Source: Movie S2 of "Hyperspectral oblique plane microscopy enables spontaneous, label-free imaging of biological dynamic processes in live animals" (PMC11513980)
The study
The authors built a single-objective, line-scanning light-sheet microscope that records Raman spectra, which reflect chemical composition, without any dye or label. They apply it to plastic particles and to live zebrafish embryos.

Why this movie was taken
It applies the method to a fast, repeating process, the beating heart of a live, unlabelled zebrafish embryo (up to 5 days old; exact age for this movie not stated). It is one false-colour panel. Green is the lipid/protein signal (2,800-2,900 cm-1), blue is water (3,100-3,300 cm-1) and red is autofluorescence (1,100-1,200 cm-1), each normalised. The movie is a reconstruction: one line was recorded at a time (35 ms exposure, 660 nm laser), the embryo was moved in 5 µm steps, and about 40 frames from the same phase of the heartbeat were averaged for each time point and line. Frames are 35 ms apart; the printed clock runs from 0 to 945 ms. Scale bar 50 µm. No label in the frames names the heart chambers.

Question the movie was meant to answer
How are the three signals distributed in and around the heart, and does their position, shape or brightness change over time?

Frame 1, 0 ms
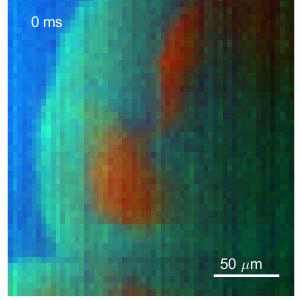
A zebrafish embryo's heart is a two-chambered pump: the atrium contracts first and fills the ventricle, which then ejects blood, with a valve limiting backflow. Its thin muscular walls enclose blood and sit in a fluid-filled pericardial cavity beneath the skin. In other work, embryonic hearts beat about 120-150 times per minute [PMC5679653], so 945 ms should span about two beats. The experiment asks whether intrinsic chemistry can reveal this motion without dye. Because the movie averages many beats at matched phase, it shows a typical cycle, not beat-to-beat variation.

At 0 ms, the water signal dominates outside the embryo, while the lipid/protein signal is strongest along its curved surface, consistent with skin and body wall. It fades deeper, probably partly through light loss in tissue. Autofluorescence concentrates in two compartments: a broad oval about 50 by 75 µm near the surface, and a narrower, deeper band that runs at least 90 µm before leaving the field. These are probably the two chambers, with blood and wall both possible sources, but I cannot say which is which. Between them lies a relatively water-rich notch, perhaps pericardial fluid. The oval is broader, but that does not make it the fuller chamber: the band lies deeper and is cut off, and one frame cannot show which is filling or emptying.

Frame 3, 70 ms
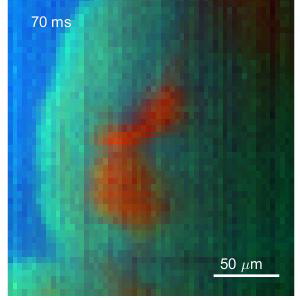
The heart appears to be moving blood from the deeper compartment toward the oval near the surface. By 35 ms the deep autofluorescent band has pulled in its far end, while only a faint thread crosses the gap. By 70 ms the far end has retreated by more than 50 µm in all, and a bright neck reaches the top of the oval. A trailing end that empties as the leading end advances suggests a bolus pushed by a contracting chamber, at roughly 0.8 mm/s.

That direction suggests the deep compartment is the atrium, the neck the atrioventricular canal and the oval the ventricle, though an inflow vein feeding the atrium could look similar. The autofluorescence therefore probably comes largely from blood, although a wall swinging through the imaging plane could contribute. The oval has not clearly enlarged, so filling is not yet demonstrated. Water-rich areas persist on both sides of the neck, consistent with pericardial fluid, while the body surface stays still.

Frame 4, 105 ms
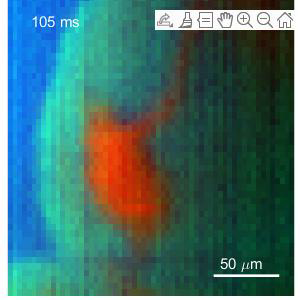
The chamber near the surface has now received the bolus, giving the filling evidence that was missing at 70 ms. In 35 ms the deep compartment and neck have drained to a faint thread, while autofluorescence inside the oval has brightened strongly and its upper end now merges with the former neck. The deep chamber losing signal as the oval gains it is what atrial systole filling a ventricle would produce, and it strengthens blood as the main source of autofluorescence.

The oval has lengthened toward the inlet, and its inlet half has broadened by roughly 5-8 µm, mostly toward the body wall, while the outflow half keeps its width. A relaxed wall stretched by incoming blood would do this, but the added volume cannot be judged from one plane. At 70 ms its interior was dimmer and mixed with lipid/protein and water signal; now that mixture lies mostly at its margin, probably heart wall around incoming blood. The remaining thread, which runs from the inlet toward the deep upper tissue, could be the collapsed atrium with residual blood or the first returning venous inflow. Ventricular ejection is not yet visible.

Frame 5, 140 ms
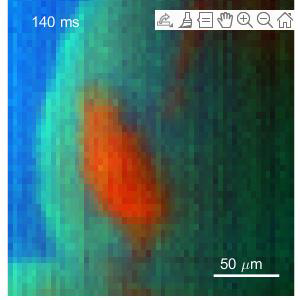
The ventricle now appears cut off from its inlet, as expected when atrial systole ends and the atrioventricular canal closes. The thread that still joined it to the deep compartment at 105 ms has broken, leaving a gap of roughly 30 µm with water-rich signal where the neck ran. Closing cushions or valve tissue would explain this, but so would a canal emptied of blood or moved out of plane.

The isolated chamber stays strongly autofluorescent, so it has not visibly emptied. It has changed shape, though: its inlet shoulder has drawn in, while its upper end reaches about 10-15 µm farther along the body wall and its lower end tapers about 5 µm farther down. Late filling could stretch it this way, or early contraction could be squeezing blood toward an outflow; neither tip can yet be named as the outflow tract.

The remnant of the thread on the deep side has broadened slightly, perhaps the first venous return to a relaxing atrium.

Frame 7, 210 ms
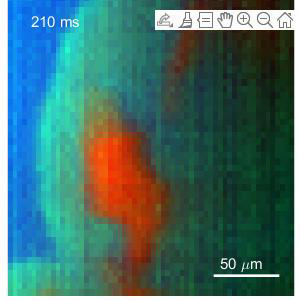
The ventricle has begun ejecting, and its lower end now looks like the outflow. By 175 ms its tapered tip has become a stout autofluorescent stalk, and by 210 ms the stalk is brighter and extends roughly 30 µm farther, nearly joining signal that has strengthened at the bottom of the field. Meanwhile the bright core has withdrawn about 15-20 µm from the opposite end, leaving a cap of mixed lipid/protein and weak autofluorescence, probably contracting muscle with little blood left inside it. Emptying at one end while the other fills fits a contraction pushing blood toward the outflow tract, and favours early ejection over late filling for the stretching at 140 ms. A heart tilting through the plane could mimic part of this.

The chamber is still far from empty. The gap at the inlet persists, as expected if the valve blocks backflow. On the deep side, the thread brightens modestly at its upstream end while its remnant nearest the inlet fades, so venous blood may already be entering the relaxing atrium from the venous side.

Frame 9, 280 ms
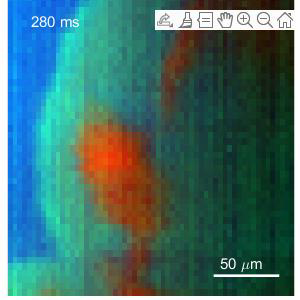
The ventricle is now well into ejection, and its outflow is draining too. By 245 ms the strongly autofluorescent core had begun to contract toward the upper half of the chamber; by 280 ms it has shrunk from about 60 µm long to roughly 25-30 µm. The half nearer the outflow has become a dimmer mixture of autofluorescence and lipid/protein signal, probably thickened muscle closing around little blood. The stalk has dimmed and pinched to a faint strand at its junction with the chamber, which suggests flow is waning, perhaps with the outflow narrowing, although tissue moving out of plane could look similar.

The last blood lies away from the outlet, so the upper cap at 210 ms was not the leading edge of a simple sweep of emptying toward the outflow; tilt may have contributed.

On the deep side, the thread has brightened, widened and crept toward the inlet, better evidence that venous blood is starting to refill a relaxing atrium. The gap to the ventricle persists, so filling has not resumed there.

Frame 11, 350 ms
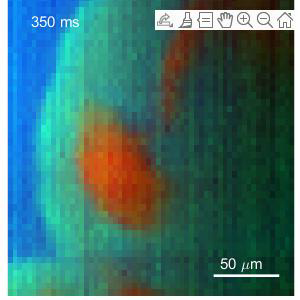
The ventricle has probably finished ejecting, at least through the outflow visible here. Its outflow stalk fades to a trace by 315 ms and is gone by 350 ms, leaving about 40 µm without clear autofluorescence between the chamber and the signal farther downstream. This suggests that the outflow has emptied and probably closed, though it may have left the plane.

With no visible connection at either end, the chamber rounds from a tapered shape into a smoother oval. Its bright core fades and shifts toward the middle of the chamber, which brightens a little, while the end beside the outflow keeps dimming. Residual blood spreading as the wall slackens would look like this; so would the heart rotating back. The chamber's outline has not clearly grown, so neither relaxation nor refilling is demonstrated. That much autofluorescence after ejection suggests that muscle contributes too, or that emptying is incomplete.

On the deep side, the thread is more continuous and reaches slightly closer to the inlet, consistent with slow atrial filling, but the water-rich gap remains and no new atrial contraction is evident.

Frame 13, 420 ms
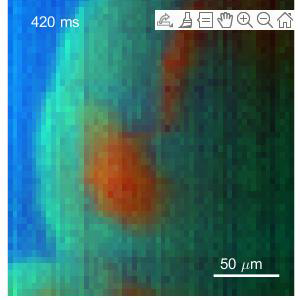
The heart appears to be in the lull before its next atrial contraction, with the atrium still refilling and the ventricle dimmer than at any time since it filled at 105 ms. On the deep side, the thread widens and brightens at its upstream part by 420 ms, consistent with venous blood collecting in a relaxed atrium. The ventricle's inlet shoulder meanwhile extends a weakly autofluorescent shelf toward the thread, roughly halving the remaining gap to 10-15 µm. This is probably the atrioventricular canal returning to its resting position, but no blood visibly crosses it.

The ventricle loses autofluorescence instead of gaining it: its core dims and draws about 5 µm from the body wall and 15 µm from the upper end, leaving a mixed lipid/protein margin, likely muscle. Its outline shrinks little, so it fades more than it contracts. With no outflow stalk visible, the cause could be late emptying out of plane, the heart rotating, or a slackening wall becoming thinner in this plane. Dimming alone therefore cannot show whether the ventricle is still emptying or already relaxed.

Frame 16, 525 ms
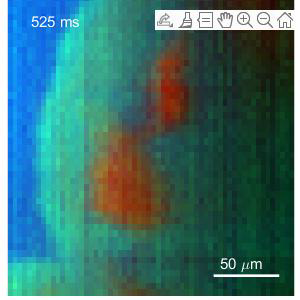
The atrium has begun its next contraction, starting a second cycle. Until 490 ms it was still filling: its band of autofluorescence widened and brightened, probably with venous blood. By 525 ms its upstream end has retreated by at least 30 µm in a single 35 ms step, while a brighter, broader core gathers next to the inlet. Slow filling followed by abrupt shortening from the venous end fits a wave of atrial excitation squeezing blood toward the ventricle.

A faint autofluorescent bridge now crosses the former gap, so the atrioventricular canal is probably opening, although canal wall moving into plane could also contribute. The ventricle draws out toward this bridge and broadens at its opposite end, but does not brighten, so it looks relaxed rather than filled.

This state closely matches 35 ms, giving a period near 490 ms, about two beats per second. Because the sequence is phase-averaged, this match shows the typical rhythm rather than regularity between individual beats.

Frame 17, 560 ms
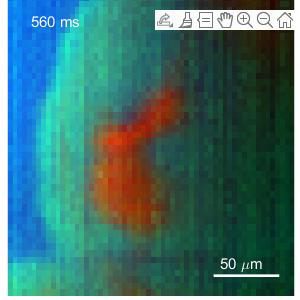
The atrium is now driving blood through the atrioventricular canal into the ventricle. Its upstream end has retreated another 25-30 µm in 35 ms, about the 0.8 mm/s estimated in the first beat, while the faint bridge at 525 ms has become a strongly autofluorescent, continuous neck. This makes an open canal carrying blood much more likely than canal wall merely entering the plane.

The ventricle brightens most at its inlet, where a head roughly 35 µm wide spreads toward the body wall. The rest of the chamber changes little in width or brightness, so blood is probably just arriving and has not yet filled it. Some of the brightening may reflect blood moving nearer the surface, where less light is lost in tissue. The water-rich areas beside the neck remain, as expected for pericardial fluid around a narrow canal.

This state resembles 70 ms, the second successive phase to recur after 490 ms, which supports that period for the averaged cycle.

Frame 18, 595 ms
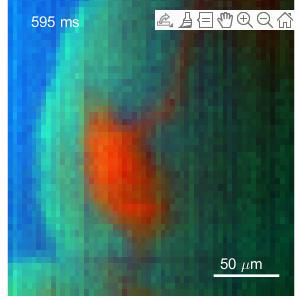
Atrial systole has now emptied its blood into the ventricle. Within 35 ms, the deep core and the canal neck drain to a faint thread, while the ventricle brightens from inlet to outflow end. The bright head that sat at the inlet at 560 ms now runs through the chamber, spreading about 50 µm (roughly 1.5 mm/s if one front moved through the plane). The ventricle also bulges 5-10 µm toward the body wall, and its upper end extends about 15 µm, so a relaxed wall is probably being stretched by incoming blood, though tilt could add to this. No stout outflow stalk has formed, so ejection is not yet evident.

Upstream of the drained core, a thin autofluorescent strand reaches the deep upper tissue where little signal lay at 560 ms. That newness favours early venous return over residual blood, though atrial wall moving into plane could mimic it.

The state resembles 105 ms, a third match at 490 ms.

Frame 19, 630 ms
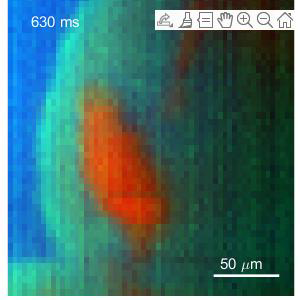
The ventricle has been sealed off from the atrium and is probably in the first moments of its contraction. The thread that still reached its inlet at 595 ms breaks, leaving roughly 35 µm of mostly water-rich signal up to a faint remnant, and the inlet shoulder flattens. A closed, emptied canal would explain this, although it could also have left the plane.

The ventricle becomes longer and more slanted instead of emptying: its upper end extends about 10 µm along the body wall, while its outflow tip tapers about 10 µm farther. Autofluorescence weakens somewhat in the upper half and strengthens near the outflow. Blood shifting within a closed chamber as the wall tightens fits this better than continued filling, though tilt remains possible; the blocky brightness beside the outflow follows scan lines and is probably exaggerated by a phase mismatch. No stout stalk has formed, so substantial ejection is not yet visible.

On the deep side, only the upstream strand persists, slightly broader, consistent with early venous return. This state resembles 140 ms, again one 490 ms period earlier.

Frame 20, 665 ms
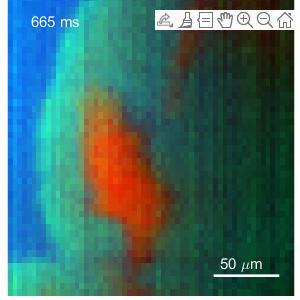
The ventricle has begun ejecting in this second beat: contraction is pushing blood out of the inlet half and into the outflow. In 35 ms its bright autofluorescent core draws back about 10-15 µm from the upper end, leaving a dimmer cap mixed with lipid/protein signal, probably tightening muscle with little blood inside. The faint tip at the opposite end becomes a distinct autofluorescent stalk about 15 µm wide, and a weak trace links it to slightly stronger signal downstream. The stalk remains dimmer than the chamber, so the outflow is probably only starting to fill.

The outflow half stays bright and bulges about 5 µm toward the body wall, so blood seems to be gathering there faster than it leaves, although tilt could contribute. The water-rich gap at the inlet persists, consistent with a closed valve blocking backflow. The deep strand becomes only slightly more continuous, so atrial refilling is still minor. This state resembles 175 ms, extending the 490 ms match into ejection.

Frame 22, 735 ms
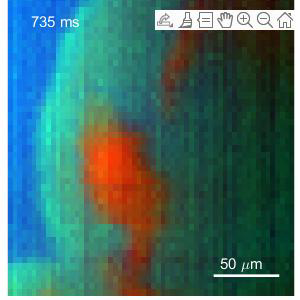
The ventricle is in mid-ejection, with its outflow open and just starting to drain. By 700 ms the stalk is a stout, continuous autofluorescent column reaching the signal downstream, probably a stream of blood leaving the chamber. By 735 ms it is slightly narrower and dimmer, while the downstream signal, which had already strengthened by 700 ms, is brighter still, as expected if blood has moved on into the outflow vessel.

Within the chamber, the upper cap dims first, then the outflow half dims between 700 and 735 ms as its lipid/protein signal rises slightly, probably muscle closing around less blood. The bright core stays nearly as intense but shrinks from about 65 to 45 µm long. It again persists away from the outlet, so this uneven emptying recurs in the averaged cycle; twisting of the heart through the plane could produce it as well.

The inlet gap remains. The deep strand widens and brightens by 735 ms, consistent with the relaxed atrium beginning to refill while the ventricle ejects. These states resemble 210 and 245 ms, again 490 ms earlier.

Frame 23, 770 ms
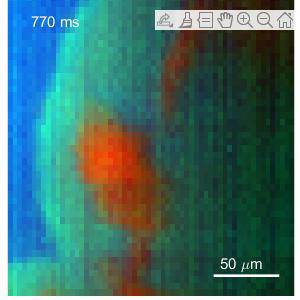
The ventricle is late in ejection, and flow into its outflow tract is waning. In 35 ms the stalk dims from a continuous autofluorescent column to a faint strand pinched at its junction with the chamber, while signal persists downstream, as expected if the last of the stream has mostly moved on. Narrowing of the outflow or its shift out of plane would look similar.

The ventricle's outflow half dims further, narrows by roughly 5-8 µm on its deep side and shows more lipid/protein signal, probably muscle drawn in around little blood. The brightest core shrinks from about 45 to 30-35 µm, and the chamber edge beside it shifts about 5 µm toward the body wall, so some rotation or translation probably accompanies the squeeze. The core ends abruptly along one scan line, so a phase mismatch between lines probably sharpens the contrast between the two halves.

The atrial strand becomes more continuous and its tip advances 10-15 µm toward the inlet, consistent with venous refilling, but a water-rich gap still separates it from the ventricle. This state resembles 280 ms, so the 490 ms match now extends through late ejection.

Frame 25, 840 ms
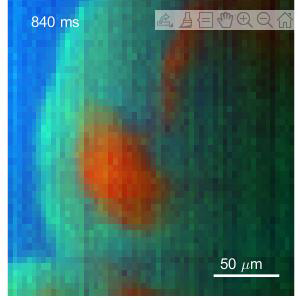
The ventricle has probably ended its ejection, with its outflow now shut or empty. The outflow stalk loses most of its autofluorescence by 805 ms and disappears by 840 ms, leaving about 40 µm of lipid/protein and water signal before the downstream vessel, which also dims. The lost stream could instead have left the plane.

With no visible connection at either end, the ventricle rounds slightly. Its bright core fades and shifts toward the middle of the chamber, where a narrow zone brightens, while the end beside the outflow does not gain signal. Residual blood spreading as the wall slackens could do this, but so could rotation of the heart; the zone's straight, scan-line edges also point to a phase mismatch. The outline hardly changes, so early relaxation is possible but not shown. Such strong signal after ejection suggests that thickened muscle contributes alongside blood, or that emptying is incomplete.

The atrial strand brightens modestly upstream with little further advance of its tip, consistent with slow venous filling behind a closed canal. The state resembles 350 ms, again 490 ms earlier.

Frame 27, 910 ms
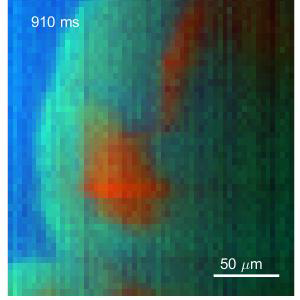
The heart is back in the lull before atrial systole: the atrium is still taking in venous blood, while the ventricle is dimmer than at any time since it filled at 595 ms. Between 840 and 910 ms the atrial strand widens and brightens, mainly upstream, with its tip almost still, as expected of a relaxed chamber filling behind a closed canal.

The ventricle's inlet half dims steadily. Its margin withdraws about 5-8 µm from the body wall and a similar distance from the upper end, leaving a lipid/protein-rich rim, probably muscle. A thin autofluorescent shelf grows from the inlet shoulder toward the strand, leaving a gap of about 10-15 µm. The atrioventricular canal is probably swinging back into position.

The sharp bright band across the chamber spans only a few scan lines and had no counterpart at the same phase of the first beat, so it is probably a phase mismatch, not pooled blood. The chamber keeps fading without an outflow stalk, which late emptying out of plane, rotation or a slackening, thinning wall could each explain. This otherwise matches 420 ms, again 490 ms earlier.

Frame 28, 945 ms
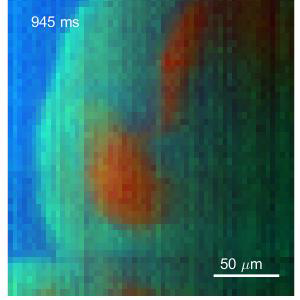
The heart stays in its resting interval, with the atrium filling behind an apparently closed canal. The deep strand becomes smoother and slightly fuller, mainly upstream, while its tip stays put, consistent with slow venous return before the next contraction. A weak inlet shelf still stops about 10 µm short of the strand, so no transfer to the ventricle is visible.

The ventricle settles into a smooth, dim oval without an outflow stalk. Its bright cross-band vanishes in one step, leaving more even signal around it, which supports the phase-mismatch reading over pooled blood. The oval has not clearly enlarged, so relaxation remains likely but unproven.

At a 490 ms period, the next atrial contraction would start around 1,015 ms, beyond this final frame. Across nearly two averaged cycles, autofluorescence shifted with the probable blood flow, while the lipid/protein-rich body wall stayed nearly still and water-rich spaces bordered the moving heart.

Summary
The embryonic heart works as two pumps in series. The deeper compartment, probably the atrium, collects venous blood and contracts from its venous end, filling the probable ventricle near the body wall, which then ejects. I infer these identities from the order and direction of movement.

From 0 to 105 ms, the atrium's autofluorescence swept through a narrow canal into the ventricle at roughly 0.8 mm/s. By 140 ms the canal looked closed or empty. The ventricle ejected through an outflow stalk from about 175 ms, strongly at 210 ms and waning by 280 ms; the stalk was gone by 350 ms. The atrium began to refill from its venous end during ejection, by about 210 ms, and brightened until 490 ms.

The sequence recurred: atrial contraction at 525-595 ms, closure by 630 ms, ejection at 665-770 ms, then rest and refilling to 945 ms. The period was about 490 ms, or two beats per second. Phase averaging means that this repeat says little about beat-to-beat regularity.

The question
The movie answers this partly. Distribution and motion are clear. Water dominates outside the embryo and is relatively strong beside the heart, probably in pericardial fluid. Lipid/protein is strongest along the nearly still body surface and appears at the ventricle's margins. Autofluorescence fills both chambers and changes most in position, shape and brightness: compare 0 ms (atrium full), 560 ms (neck open), 210 and 735 ms (outflow stalk), and 945 ms (rest again). The other two signals change in the opposite sense: as blood probably fills the ventricle's inlet half, displayed water falls by about half and lipid/protein by about a quarter, and both recover by the next rest.

What each signal means in tissue is less clear. Blood and heart wall are not separated, signal fades with depth, and one plane cannot distinguish emptying from tilt. Neighbouring scan lines are not always at the same phase, which makes false bands such as that at 910 ms. The normalised signals do not give absolute composition or chamber volume.

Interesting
1. *Filling depends on atrial contraction.* The ventricle gains signal mainly at 70-105 and 560-595 ms, with no visible transfer during the lull. The relaxed ventricle may be stiff, or the canal may stay shut. Confidence is moderate. Tracking labelled red cells through the canal with heart-gated volumetric imaging would test it.

2. *The ventricle empties unevenly.* At 280 and 735-770 ms, its brightest core remains in the half away from the outflow. This could reflect regional contraction timing or trapped blood, but twisting through the plane is a serious alternative. In the second beat the core's edge follows a scan line, so phase mismatch sharpens it, although the first beat shows the same pattern with a softer edge. Confidence is low. Calcium imaging plus three-dimensional wall tracking would separate these.

3. *The ventricle keeps fading after its outflow closes, yet stays far from dark.* From about 315 to 490 ms its brightness falls by roughly a quarter while its outline hardly changes, and the same recurs after 805 ms. Residual blood leaving out of plane, rotation, or intrinsically fluorescent muscle thinning as it relaxes could explain it. I am confident of the fading and of the remaining signal, but not of their source. Embryos without circulating blood cells, as after gata1 knockdown [PMC2773122], or separate blood and heart-muscle reporters, would identify it.

